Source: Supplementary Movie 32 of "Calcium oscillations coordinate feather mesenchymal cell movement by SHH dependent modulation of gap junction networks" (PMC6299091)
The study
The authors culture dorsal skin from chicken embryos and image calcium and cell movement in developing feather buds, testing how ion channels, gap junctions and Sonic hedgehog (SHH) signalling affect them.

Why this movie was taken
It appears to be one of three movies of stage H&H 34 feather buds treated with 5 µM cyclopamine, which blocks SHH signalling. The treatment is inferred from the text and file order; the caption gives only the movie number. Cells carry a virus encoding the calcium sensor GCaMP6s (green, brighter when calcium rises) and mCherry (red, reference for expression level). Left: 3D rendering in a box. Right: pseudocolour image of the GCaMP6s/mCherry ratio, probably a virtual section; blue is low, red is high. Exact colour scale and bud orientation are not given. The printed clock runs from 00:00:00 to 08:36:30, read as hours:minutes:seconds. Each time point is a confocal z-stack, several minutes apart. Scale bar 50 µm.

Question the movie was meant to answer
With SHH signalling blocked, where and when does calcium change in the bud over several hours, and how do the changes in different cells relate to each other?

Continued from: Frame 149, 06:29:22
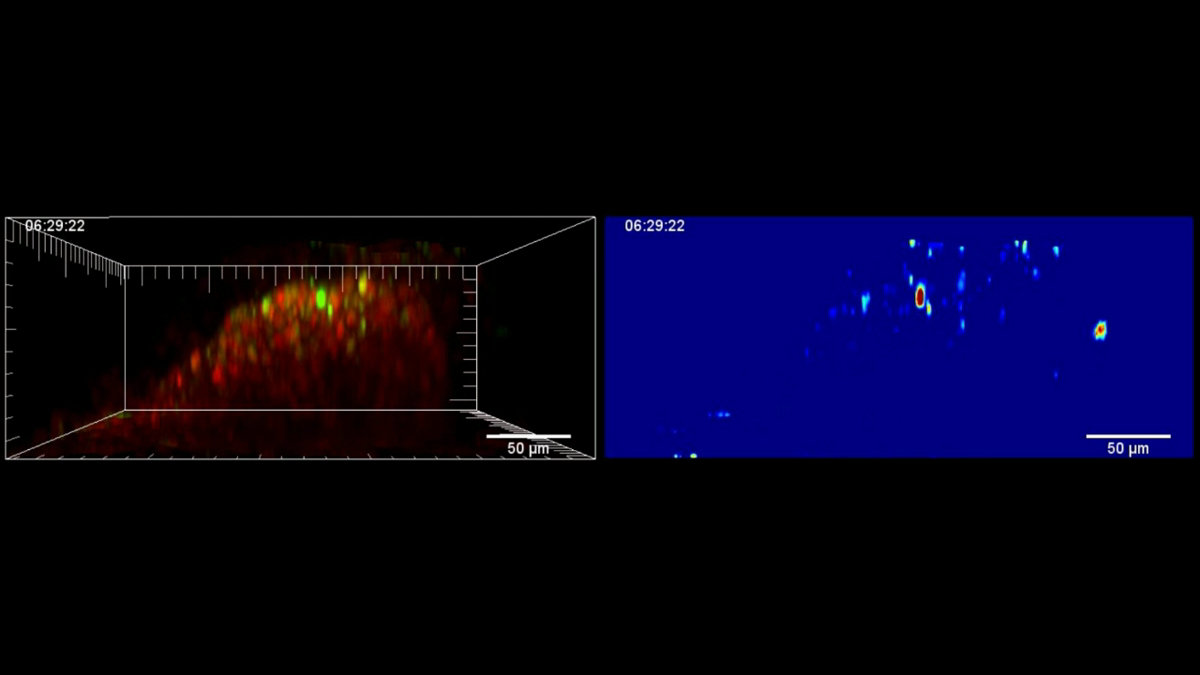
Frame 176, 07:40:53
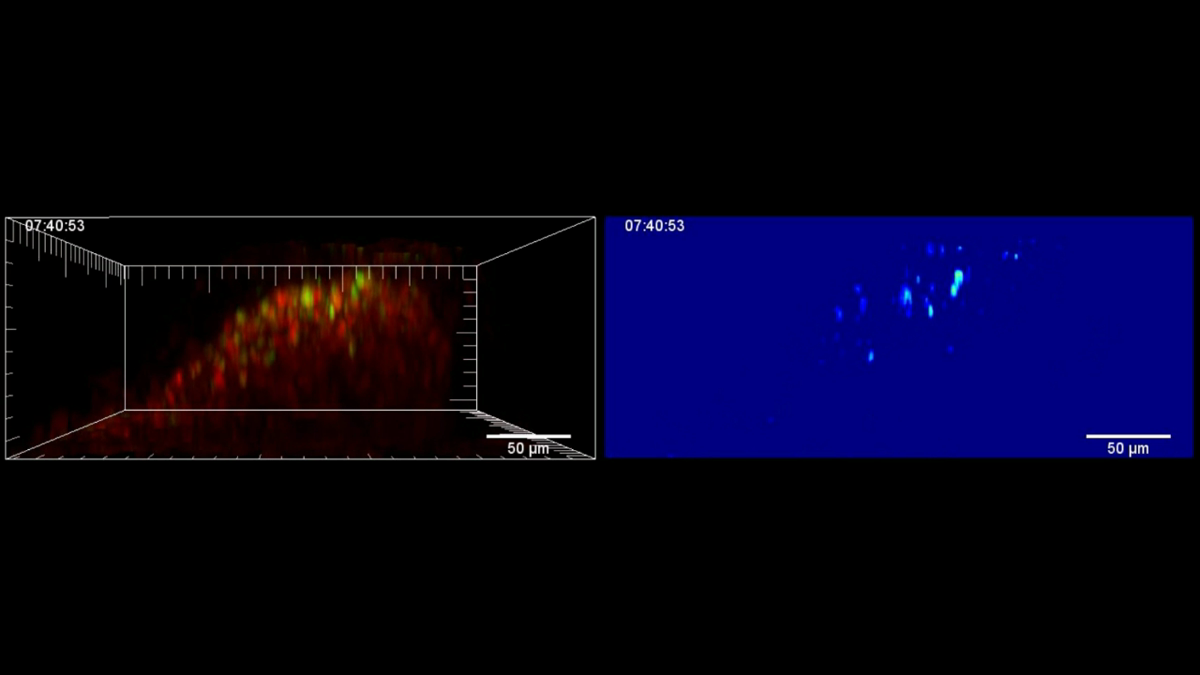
The strongest apical cell ends its long calcium elevation abruptly, and activity becomes a set of moderate signals in cells around it. Its ratio and GCaMP6s collapse between 06:29:22 and 06:37:18: either entry or release stopped and clearance caught up within about eight minutes, or the cell was lost. Its companion does not follow: it stays high through the collapse, remains moderately raised until about 07:17 and then declines slowly, so the two do not share calcium freely.

By 06:53:12 another site about 7 µm toward the flank becomes moderately high and stays so until 07:24:59. The companion hardly shifts, so this is probably another neighbour rather than the first cell moving. By 07:40:53 two adjacent spots light across the apex, where only weak activity preceded them. Local coupling or released ATP could link these sites, but gaps in time and no visible front leave independent firing possible.

The interval's strongest new flare is a far-side cell that lights at 06:45:15, is already fading at 06:53:12 and is quiet by 07:01:09. It overlaps the dome in this view, but a companion cross-section of the same bud places a flare at that time about 20 µm outside the dense mesenchyme, so it is probably epithelial. Basal tissue stays mostly quiet. The strong off-dome signal fades after 07:09:05, so it was not a fixed ratio artefact.

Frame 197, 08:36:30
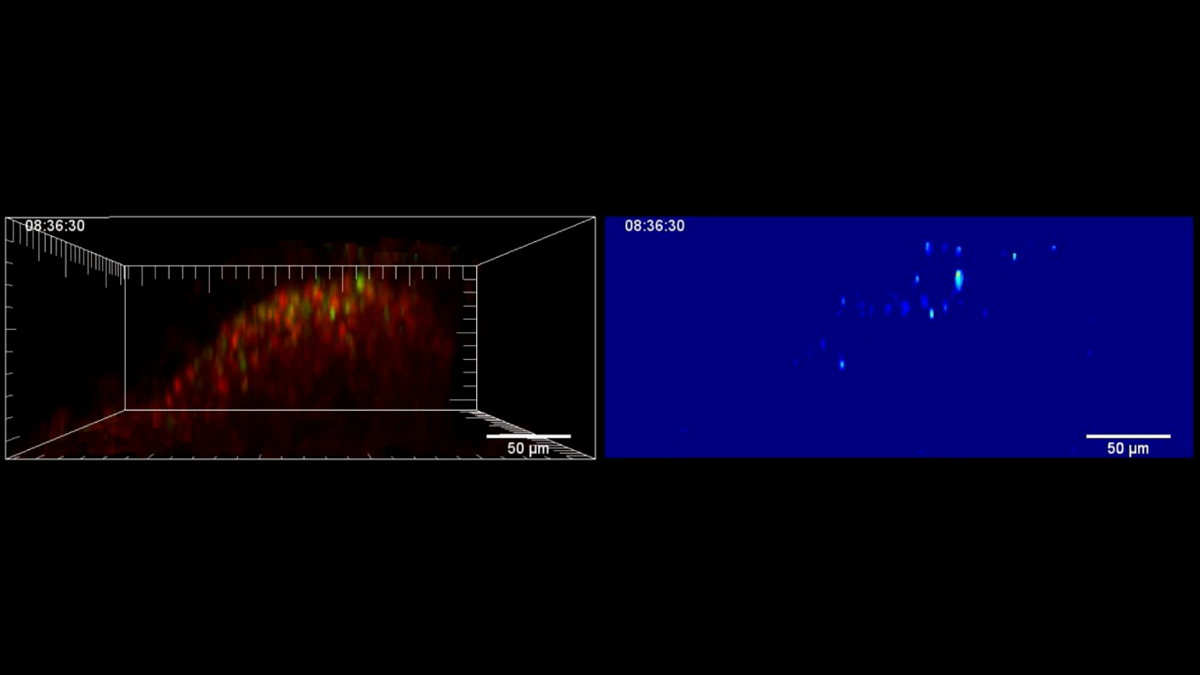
Calcium activity narrows to a few apical cells that rise and fall on their own schedules, while most of the bud stays low. Of the paired sites across the apex, one strengthens, peaks at 08:04:43 and remains raised to the end, while its partner about 8 µm away weakens from 07:48:49. The pair probably shares a trigger or some coupling, but calcium is not equalised between them. The moderate cluster closer to the flank is weak from 07:48:49.

A small nearby cell is raised at 07:48:49, dips at 08:04:43, recovers by 08:12:40 and is weak at 08:36:30. That suggests repeated entry or release, and its dip coincides with its neighbour's peak. A subapical cell stays raised throughout.

A flank cell rises weakly and alone from about 08:12:40 and flickers rather than staying up. Deeper tissue stays mostly quiet, although mCherry there has lost nearly half its starting signal, so weak events could be missed. The bud thus still generates calcium signals under the inferred SHH block, without visible bud-wide synchrony. Weak gap-junction coupling is one possible reason, but this movie has no untreated comparison.

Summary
A feather bud is a mesenchymal dome under epithelium. Its cells raise calcium through entry or store release, and gap junctions or released ATP could recruit neighbours. Under the inferred SHH block, most mCherry-expressing cells stay near low ratio for 8.6 hours, while scattered cells signal on individual schedules. At 00:00:00 a basal site and a small apical cell are high, and the basal rise ends by 00:07:56. Neighbouring apical cells brighten together between 01:11:30 and 01:19:27, and flank cells join by 01:59:11. Apical clustering strengthens at 03:02:45, decays unevenly, returns almost as strongly from 04:06 to 04:22 with activity stepping about 25 µm down the flank, collapses by 04:30:10 and re-forms around 04:54 to 05:01. One apical cell then dominates from 05:41:41 to 06:29:22 and drops by 06:37:18, while a strongly mCherry-expressing neighbour surges at 05:57:34 and has gone from view by 06:21:25. Activity narrows to a few apical cells by 08:36:30. Deep sites flare occasionally and briefly, strongly at 00:00:00, 02:46:52, 05:01:57, 05:33:44 and 05:57:34. Calcium signalling therefore continues, locally and mostly asynchronously.

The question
The movie answers partly. Where and when is fairly clear: changes recur mainly in cells at or near the apex of the dome, with brief basal flares and longer apical or flank elevations (02:15:05, 03:58:23, 06:29:22). Apical activity waxes and wanes in episodes peaking near 01:55, 03:14, 04:14, 05:00 and 06:10, with changing membership; five uneven intervals of roughly 45 to 80 minutes are too few to call a rhythm. Relations between cells are less clear. Neighbours sometimes rise within one or two stacks (01:19:27, 03:02:45, 05:17:51), and flank cells rise in sequence from 04:06 to 04:22, which fits coupling or a shared stimulus, yet cells usually decay separately and no bud-wide synchrony or sweeping front appears. In other work, dye passes less readily toward the centre of H&H 34 buds (PMC11161087), so limited coupling need not come from the drug. Stacks about eight minutes apart could miss fast waves. Without an untreated bud, the movie cannot show what SHH blockade changed, and cell layers are not marked.

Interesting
First, long calcium elevations may have different endings. The flank cluster of 01:59 shrinks gradually, which suggests recovery, whereas the mCherry-bright cell splits into two spots at 06:13:28 and loses both reporters by the next stack, which suggests overload and breakup (moderately sure; division or movement out of view is possible). The dominant cell's drop after 06:29:22 could be either. Imaging every few seconds with a death dye, then blocking calcium entry, would test it.

Second, active cells favour the outer rim of the dome. Companion movies cut away a sparse outer shell to leave "mesenchyme only", so many active cells are probably distal mesenchyme, with others in the overlying epithelium. Deep mCherry falls by about a third in the first three hours and nearly half by the end, so weaker detection could contribute (moderately sure of the pattern, unsure of its cause). Layer-specific sensors and a uniform calcium ionophore response would separate these.

Third, the rounded dome at 00:00:00 becomes lopsided: one flank spreads outward by about 15 µm within the first two and a half hours, and its upper slope sinks by a similar amount after about 05:00. Asymmetric growth or cell movement could continue under the inferred block; tilting, drift or collapse could look similar (unsure). Tracking nuclei against fixed landmarks, with vehicle controls and an SHH target-gene readout, would distinguish them.

